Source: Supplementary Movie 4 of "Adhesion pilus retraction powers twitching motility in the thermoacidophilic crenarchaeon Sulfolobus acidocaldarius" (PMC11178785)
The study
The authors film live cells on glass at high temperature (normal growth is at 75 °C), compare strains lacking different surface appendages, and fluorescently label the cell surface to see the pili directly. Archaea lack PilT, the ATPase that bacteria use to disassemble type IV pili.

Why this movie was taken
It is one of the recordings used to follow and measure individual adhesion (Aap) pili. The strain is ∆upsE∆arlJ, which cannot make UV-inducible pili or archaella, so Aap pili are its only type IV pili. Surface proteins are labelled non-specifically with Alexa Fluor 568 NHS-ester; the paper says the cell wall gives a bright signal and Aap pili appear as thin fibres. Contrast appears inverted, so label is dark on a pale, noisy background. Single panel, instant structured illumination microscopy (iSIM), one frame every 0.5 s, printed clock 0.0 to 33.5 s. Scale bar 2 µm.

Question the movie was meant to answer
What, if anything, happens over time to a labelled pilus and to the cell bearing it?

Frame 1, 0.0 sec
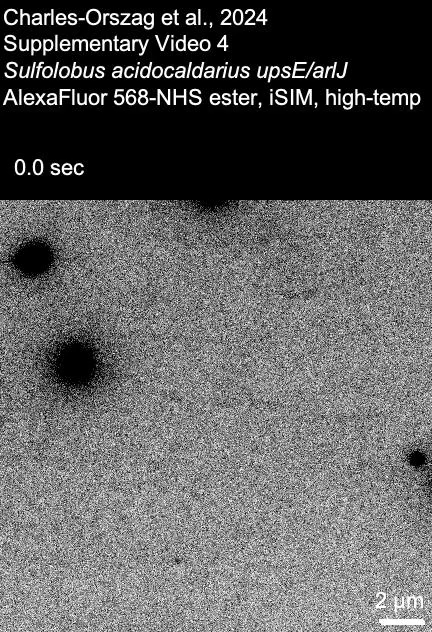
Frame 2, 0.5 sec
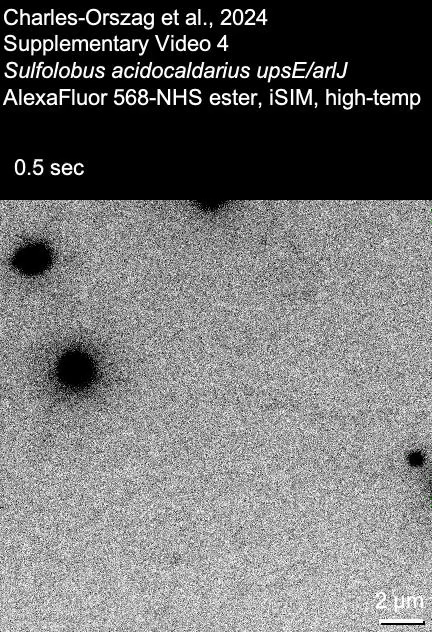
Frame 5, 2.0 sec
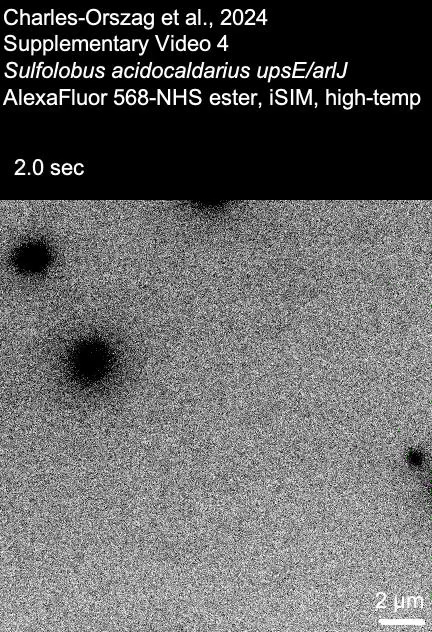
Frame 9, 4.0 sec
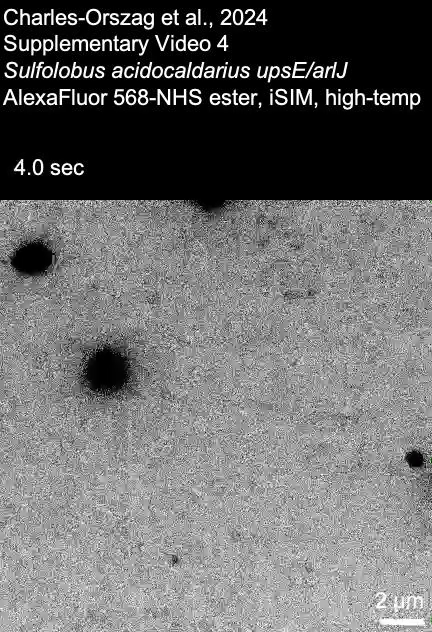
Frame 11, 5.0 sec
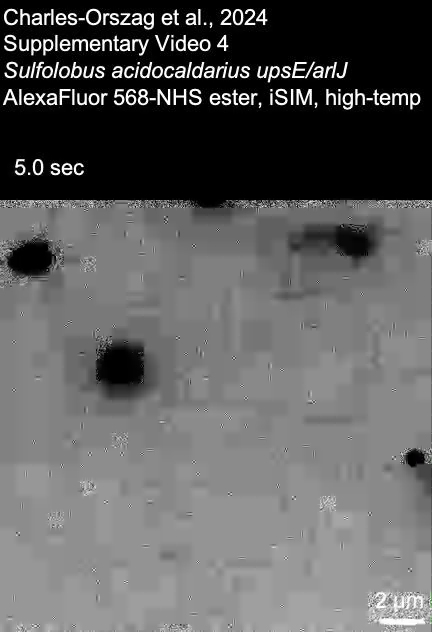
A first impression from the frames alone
The cell travels about 10 µm up a candidate Aap pilus that is used up at the cell end, in an organism with no PilT. Frames: the cell gains about 10 µm along the fibre in 33.5 s, about 0.3 µm/s. The far end stays within about a micrometre of its place, the span ahead shrinks from about 11 µm to under 2 µm, and no fibre is left behind. Neighbours and the stuck speck stay still, so this is not stage drift. Established: archaea lack PilT, so growth, rest or breakage might be expected. Inference: the pilus is disassembled at its base, by AapE working in reverse or by a motor-independent route. The glow hides the junction, and the label is not pilin-specific.

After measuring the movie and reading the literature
Archaeal cell hauls itself along a shrinking pilus
One heat-loving archaeal cell moves about 10 µm along a surface-anchored hair-like fibre whose free length shrinks as the cell advances, which is the single-pilus retraction event that the source paper already reports and measures.

Untested points first. Whether any fibre is left behind the cell has no decisive test here. In this movie the vacated stretch was barely visible beforehand, and the clearest stretch is still in the cell's glow at the end. In Movie 7 the fibre vanishes where the cell has passed, but fixed specks and fibre ahead of the cell also fade. No labelled Aap-null movie is available, the dye is not pilin-specific, and no motor was tested.

What is seen is one cell out of one. It travels 10.6 µm net in 33.5 s at a near-constant 0.31 µm/s, while two neighbours shift by 0.14 and 0.21 µm. The stage did not move. A free cell of this non-swimming strain passes the other way at roughly 9 µm/s, so passive carriage is unlikely, though that is one cell at unknown height.

The fibre is real but close to the noise. Against blank-glass boxes given the same search, its middle stretch stands out in four of four windows and its far stretch in five of seven, up to frames 53-60. A stricter detector missed most of the near half early on. A mark near 12.3 µm stays put as the cell approaches, which argues against the fibre being reeled in from the tip, unless the mark is a speck on the glass. The far end is fixed only to 1-2 µm, and the distal piece shifts sideways by about 0.6 µm.

The best explanation is retraction of one anchored Aap pilus. A ∆aapA cell in Movie 7 does the same, 9.0 µm in 25.5 s at 0.35 µm/s, and one cell in Movie 2 does so by eye. The paper adds the genetics: ∆aapF cells lose displacement, while the parent of this strain keeps it, and the strain carries Aap pili. Disassembly at the base, and AapE in reverse as against no motor, remain inferences.

None of this is new. The source paper names this movie a single-pilus retraction event, measures 19 such events at a mean of 0.3 µm/s, and draws initial and final lengths in Fig. 2c. It discusses the missing PilT, AapE and intrinsic instability, and reviewers pressed the same point. Retraction without a dedicated retraction ATPase is also known for Vibrio TCP and Caulobacter Tad pili. The finding is right in essence, fully reported, and of low further interest.

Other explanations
1. Cell slides over the fibre and leaves it, or coils it on its surface: about 0.07. For: wake tests are low-powered or confounded, and small ridge hits occur behind the cell. Against: the vacated stretches look like blank glass in both movies.
2. Fibre is another appendage (threads are not deleted in this strain) or a bundle: about 0.03. Against: Aap dependence of motility and Aap pili seen on this strain. Threads are known to me only from an abstract.
3. Convection or rolling of a loose cell: about 0.02. For: ∆aapB and ∆aapX cells can drift directionally. Against: direction opposite to one passing cell, which may be at another height.
4. Stage drift: below 0.01; two neighbours move 0.14 and 0.21 µm.
5. Compression artefact: explains some dashes, not the fibre, which beats blanks in frames 1-8 and in later windows.

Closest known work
Nearest: PMC11178785, the source (opened): same movie, claim and speed; nothing is left as new.
PMC11178815 (opened): Aap pilus structure and discussion of retraction without PilT; no retraction movies in the passages read.
PMC8383144 (opened): earlier DIC study suggesting twitching without PilT; the passages read do not show pili.
PMC13584746 (opened): 2026 review restating Aap retraction without a dedicated ATPase.
PMC6581867 (opened): Caulobacter Tad pili, walking against flow at about 300 nm/s; a bacterium, same kind of event.
PMC5207764 (opened): Vibrio TCP retract without a retraction ATPase, needing TcpB.
PMC11300603 (opened): CpaF drives both extension and retraction.
PMC10418518 (preprint of the source): could not be opened.

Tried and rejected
Kymograph: too noisy for a tip track. Thresholded ridge detector: missed stretches visible by eye, so replaced by box contrast; its negative results are reported above. Wake test in the main movie: low power. Wake test in Movie 7: first attempt used a badly fitted fibre line (fibre numbers discarded, cell track kept); second is confounded by fading. Lateral jitter as a tension gauge: no steady trend (0.41, 0.22, 0.24, 0.29 µm), so no force is claimed.

